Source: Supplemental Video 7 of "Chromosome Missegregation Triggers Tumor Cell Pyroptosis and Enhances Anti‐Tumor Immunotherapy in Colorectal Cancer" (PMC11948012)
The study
The authors change the levels of the transcription factor YY2 and the mitotic checkpoint gene BUB1B in human HCT116 colorectal cancer cells, and examine mitosis, chromosome segregation and cell fate.

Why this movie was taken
It is the control of a pair. The cells received the empty vector (pcCon, pcEF9-Puro); the partner movie shows BUB1B-overexpressing cells. Nuclei were stained with the live DNA dye Hoechst 33342; the signal is shown in green, presumably a display colour. Single panel, inverted fluorescence microscope, 37 °C and 5% CO2. Images were taken every 5 min; the printed clock runs from 00:00 to 01:00, which with 13 frames fits hours:minutes. No scale bar is visible in the first or last frame. Identification follows the file's caption; the file number (s006) does not clearly match the video number, so which movie of the series this is remains slightly unsure.

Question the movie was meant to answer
How does the stained DNA of a control cell change over time, and how long does mitosis take?

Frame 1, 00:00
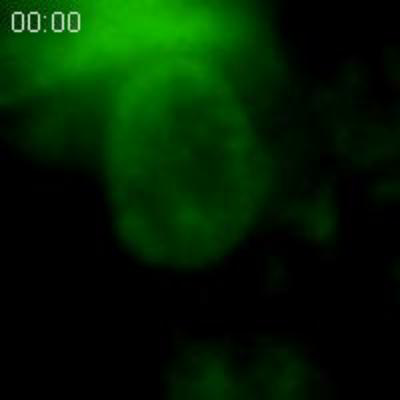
The HCT116 cell at the centre still keeps its DNA in one large oval nucleus with a smooth outline, so it is in interphase or, at the latest, early prophase. Hoechst binds the minor groove of AT-rich DNA, so its signal reports where chromatin lies and how tightly it is packed. Here it is dim and spread out, somewhat stronger along the rim, with darker regions inside that are probably nucleoli. No separate chromosomes or metaphase plate can be seen, though the blur could hide early condensation. Out-of-focus light from a much brighter neighbour overlaps the upper end of the nucleus, so brightness there says little about compaction.

In a normal division, chromatin condenses, the nuclear envelope breaks down, and spindle microtubules capture kinetochores and align the chromosomes. BUB1B encodes BubR1, which joins Mad2, Bub3 and Cdc20 in the mitotic checkpoint complex. That complex restrains APC/C until kinetochores are attached; APC/C then triggers loss of securin and cyclin B, releasing sister chromatids and allowing mitotic exit. Extra BubR1 could strengthen this brake, but longer mitosis does not follow automatically: in mouse fibroblasts, extra full-length BubR1 left the time from envelope breakdown to anaphase unchanged (PMC4987139). This empty-vector cell supplies the baseline: how long DNA takes to condense, align and separate, and how evenly it divides. Hoechst shows only the DNA; spindle and checkpoint activity must be inferred.

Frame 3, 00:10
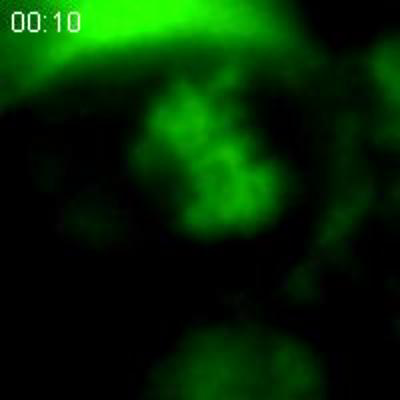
The cell has entered mitosis and reached prometaphase. At 00:05 the nucleus kept its oval outline, but its chromatin had become coarse and patchy, as expected in prophase, when Cdk1 activity and condensin compact the chromosomes. By 00:10 that outline is gone and the DNA forms a smaller, brighter, lobed mass, so the nuclear envelope probably broke down between these two time points. Tighter packing raises the Hoechst signal per area, though a focus shift may add to it. The speed suggests the cell was already in late G2 or early prophase at 00:00.

The mass is elongated but not yet a plate: a dimmer lobe on one flank and a projection at the upper end are probably chromosomes still being captured and moved inward by spindle microtubules. Unattached kinetochores would now be generating the BubR1-containing checkpoint complex, though Hoechst cannot show this. Apoptotic condensation is less likely, given the preceding patchy stage and irregular edges. Mitotic timing can start at about 5–10 min.

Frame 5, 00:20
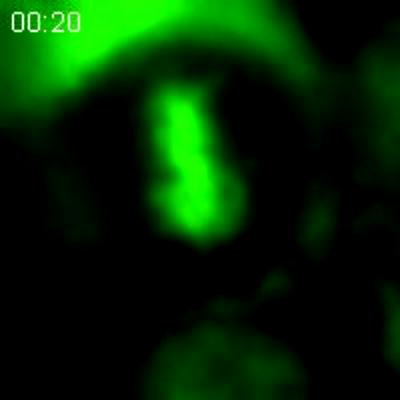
The spindle has gathered most of the chromosomes at its equator, taking the cell from prometaphase to late prometaphase or early metaphase. By 00:15 the side lobe had largely merged into a narrower, brighter mass; by 00:20 the DNA forms a slim, intense band, a metaphase plate seen nearly edge-on. Microtubule attachment and motors such as CENP-E probably drive this congression, while edge-on viewing adds to the brightness by stacking chromosomes along the line of sight. The ordered plate further weakens the apoptosis explanation.

Dimmer shoulders flank the lower end of the plate. They may be chromosomes still aligning, chromosome arms, or part of a tilted plate out of focus. If some kinetochores remain unattached, BubR1-containing complexes should still restrain APC/C; no sister separation is visible. The plate is also more upright than the earlier mass, so the spindle may have rotated, although congression alone could change the outline. Near-alignment took roughly 10–15 min from the probable envelope breakdown.

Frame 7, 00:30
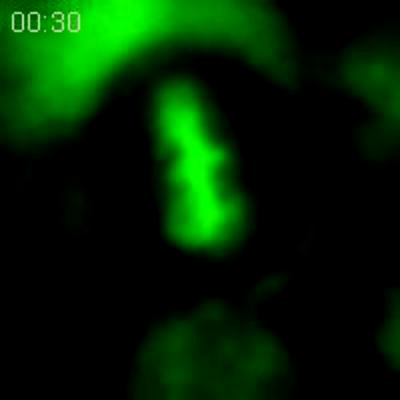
The cell holds its chromosomes at the spindle equator and has not entered anaphase: at 00:25 and 00:30 the DNA is still one continuous band, with no gap between sister sets. The band keeps nearly the same tilt, so any earlier spindle rotation has largely stopped.

The plate is still being adjusted. A small projection stands out from one flank at 00:25 and 00:30, and the dim shoulders at the lower end change shape but persist. These are probably chromosome arms pushed outward by polar ejection forces, or chromosomes oscillating near the equator, although a tilted plate could look similar. No bright, clearly isolated chromosome lies near either presumed pole.

Sister cohesion therefore probably remains intact. Either a few unattached kinetochores still sustain the BubR1-containing brake, or the checkpoint is already satisfied and APC/C is still lowering securin and cyclin B; Hoechst cannot distinguish these. The cell has now spent about 20–25 min in mitosis since probable envelope breakdown.

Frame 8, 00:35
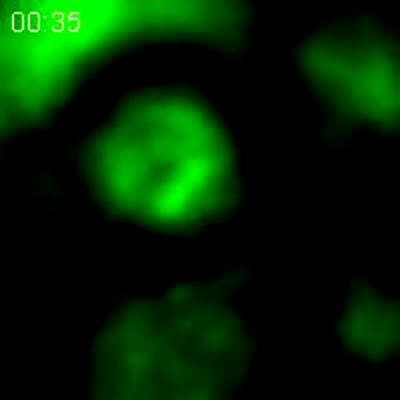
The chromosomes have left their edge-on metaphase arrangement, either because the spindle has tilted or because anaphase is beginning. The slim band has become a rounded, mostly dimmer mass with darker gaps inside. It is about 1.6 times as wide as the band was at 00:30, but its longest span is shorter by about a fifth to a quarter.

Cortical dynein pulling on astral microtubules commonly turns spindles, and a more face-on plate would explain the broadening, the gaps and the lower signal per area. However, a tilted disc should keep one full diameter, so tilt alone does not explain the shortening. Early anaphase on a tilted axis fits both changes better: two compact sister sets, each shorter than the plate, would overlap along the line of sight. Chromosomes drawing closer together, or a focus shift, could also contribute.

The short, bright bar at one side could be a steeply tilted part of the plate or one sister set in focus. Two separate sets cannot be resolved, so the timing of APC/C-driven cohesin cleavage stays open. A return to interphase is unlikely within 5 min, especially with that compact bar.

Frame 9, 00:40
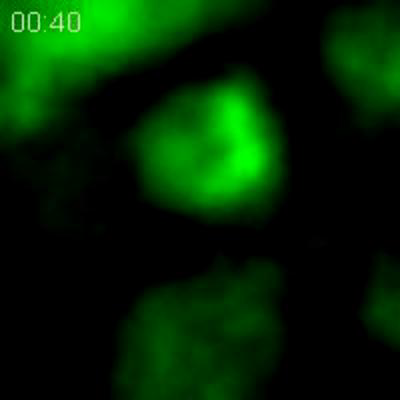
The chromosomes are still condensed and being rearranged, and clear sister separation cannot be seen. The short bright bar of 00:35 has given way to a longer arc along one flank, curving around a darker centre, with dimmer DNA opposite. This could be a tilted metaphase ring with one edge sharper or more nearly edge-on, or early anaphase with the arc as one sister set and the dim patch as the other, out of focus. A focus change could also alter which edge looks bright. The cell's sideways shift is largely shared by its neighbours, so it is not evidence of migration.

The evidence pulls both ways. The whole mass has not lengthened since 00:35, so no new poleward movement shows in the image plane, although movement along the line of sight would be hidden. The arc's hollow side faces the dim DNA, whereas a set curving around its own pole would face the other way, unless the arms of outer chromosomes trail behind. Against an intact plate, the longest span is still about a fifth shorter than the metaphase band. Anaphase onset, and thus APC/C activation, therefore cannot be timed from here, about 30–35 min after probable envelope breakdown.

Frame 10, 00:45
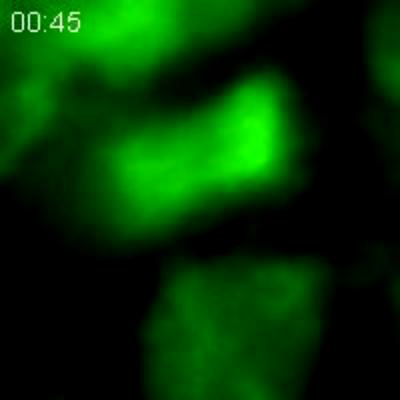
The cell has probably entered anaphase, with the two sister chromosome sets being pulled apart. The rounded mass has become about 1.6 times longer and waisted, with two roughly parallel DNA masses at its ends. The dimmer one has moved against the drift shared by neighbouring nuclei, so real separation is more likely than a tilted plate alone. APC/C has then presumably caused securin loss and let separase cut cohesin, while shortening kinetochore fibres and spindle elongation move the sets poleward.

The arc at 00:40 may already have been one set in early anaphase. The set centres now lie a little over half a metaphase-plate length apart, so separation probably began some minutes before this time point. Onset falls between about 00:30 and 00:45, some 20–40 min after probable envelope breakdown.

DNA signal still joins the two sets. Trailing arms and blur could explain it, but lagging chromosomes or a chromatin bridge cannot be excluded. Their unequal brightness probably reflects focus or tilt and does not show unequal segregation.

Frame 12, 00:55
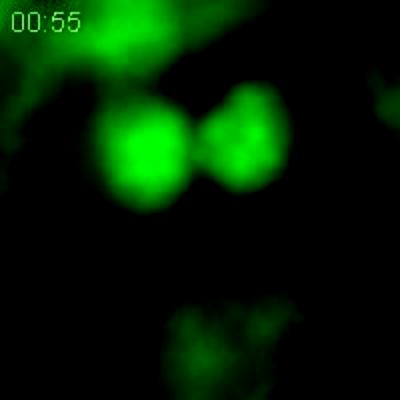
The cell has completed most of its chromosome segregation and is probably in late anaphase or telophase. By 00:50 a deep waist divided the DNA into two masses, and by 00:55 both are rounded and compact, which makes the anaphase call at 00:45 much more secure. The masses are scarcely farther apart than at 00:45, so poleward movement has probably slowed or ended, unless a tilted spindle hides some of it. Falling Cdk1 activity would now let the sets cluster and begin rebuilding nuclear envelopes. One mass is lobed with a dimmer centre, as in a ring-shaped telophase set, but neither has clearly decondensed.

The broad DNA link has shrunk to a narrow neck, still about half as bright as the masses. That is more signal than their blurred edges should give, so some DNA probably still lies between them: a trailing arm reaching out from the lobed set, a thin bridge or a lagging chromosome. The other mass is about a fifth larger in outline, and it has changed from the dimmer set at 00:50 to the brighter one now. Such a swap points to focus or tilt, so equal DNA content can be neither claimed nor denied. Cytokinesis cannot be seen with Hoechst. Envelope breakdown to this stage took roughly 40–50 min.

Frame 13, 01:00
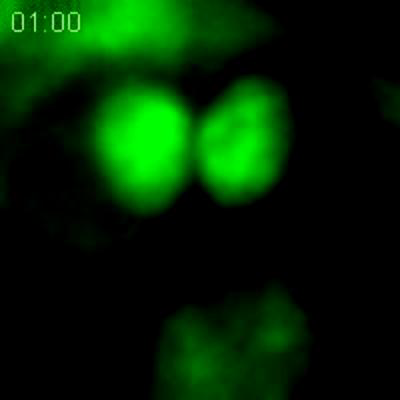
The cell is probably in telophase, with two daughter nuclei starting to form. The set that was lobed at 00:55 is now a larger, smoother oval with patchy chromatin inside, and its partner has grown at least as much, both by roughly 15–25% in outline. This fits early decondensation as Cdk1 targets are dephosphorylated and new envelopes begin importing proteins, although tilt or focus could enlarge the outlines too. In human RPE1 cells, chromosome volume rises in late anaphase and jumps once the envelope is laid down (PMC11346515). The centres have barely moved, so poleward movement has largely ended.

The neck noted at 00:55 has become a narrow gap as the nearby protrusion rounded into its nucleus. The remaining signal there is about what the blurred edges of two adjacent nuclei would give. That favours a trailing arm over a persistent chromatin bridge, though a thin one could be missed. No separate lagging chromosome or micronucleus is visible, but equal DNA content remains unproven, and Hoechst cannot show abscission.

This control therefore took roughly 50–55 min from probable envelope breakdown to this stage, with anaphase onset at about 20–40 min. The movie ends before clear interphase, so this is one cell's baseline, not its full mitotic exit.

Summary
Mitosis packs duplicated chromosomes, attaches them to a spindle and delays separation until kinetochores are attached. BubR1, encoded by BUB1B, is part of that brake; Hoechst shows only the DNA. This HCT116 cell began with one dim, oval nucleus at 00:00. Its chromatin turned patchy at 00:05, and by 00:10 the nuclear outline was lost and the DNA compacted, so the envelope probably broke down between them. The spindle gathered the chromosomes into a nearly edge-on plate by 00:20, which persisted through 00:30. At 00:35–00:40 the DNA became a rounded mass, wider than the plate but about a fifth shorter, with a bright bar and then an arc; tilt alone does not explain this, and early anaphase on a tilted axis is at least as likely. Two sister sets were pulling apart by 00:45, presumably after APC/C released separase to cut cohesin. They became compact masses by 00:55 and two enlarged ovals at 01:00, probably telophase nuclei beginning to decondense.

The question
The movie answers this partly. The order is clear: a diffuse nucleus (00:00), condensation (00:05–00:10), a plate (00:20–00:30), separating sets (00:45) and two daughter DNA masses (00:50–01:00). Probable envelope breakdown to early telophase took about 50–55 min. Envelope breakdown to anaphase, the interval most relevant to BubR1, took only somewhere between 20 and 40 min, because 00:35–00:40 are ambiguous. The end of mitosis is not reached with certainty, and cytokinesis is invisible. No lagging chromosome or micronucleus is evident at 01:00, but equal segregation is unproven. In the partner movie, a BUB1B-overexpressing cell still holds a band-like plate at 00:45 and ends with two clearly unequal DNA masses. One cell of each kind, both blurred, cannot define an average or prove a BUB1B effect.

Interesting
1. The plate was edge-on until 00:30, then rounded and shorter at 00:35–00:40 before the sets parted in plane at 00:45. The shortening is clear; its cause is not. Two other control cells of the paper (shCon, Video 9; pcCon, Video 11) also lose plate length 5–10 min before two masses appear, which favours early anaphase on a tilted axis over chance spindle swings, with moderate to low confidence. Fast z-stacks with labelled tubulin, centrosomes and a securin or cyclin B reporter would separate the two.

2. DNA joined the sister sets at 00:45, still formed a neck brighter than blur predicts at 00:55, and by 01:00 left a gap that blur could explain. Trailing arms or a lagging chromosome may have been recovered late. Confidence is low to moderate because of the focus. Confocal H2B and CENP-A imaging, plus fixed-cell PICH staining for ultrafine bridges, would distinguish these.

3. The daughter masses end almost touching, their centres about 0.6 plate lengths apart and scarcely farther than at 00:45; the same two control cells also end with close masses. Tilt could hide distance, or spindle elongation could be limited by crowding: from 00:15 to 00:35 the bright neighbour curved around a dark halo enclosing the plate, as if the rounded mitotic cell pressed into it. The closeness is clear, its cause uncertain. Pole-to-pole tracking in 3D at different cell densities would test it.

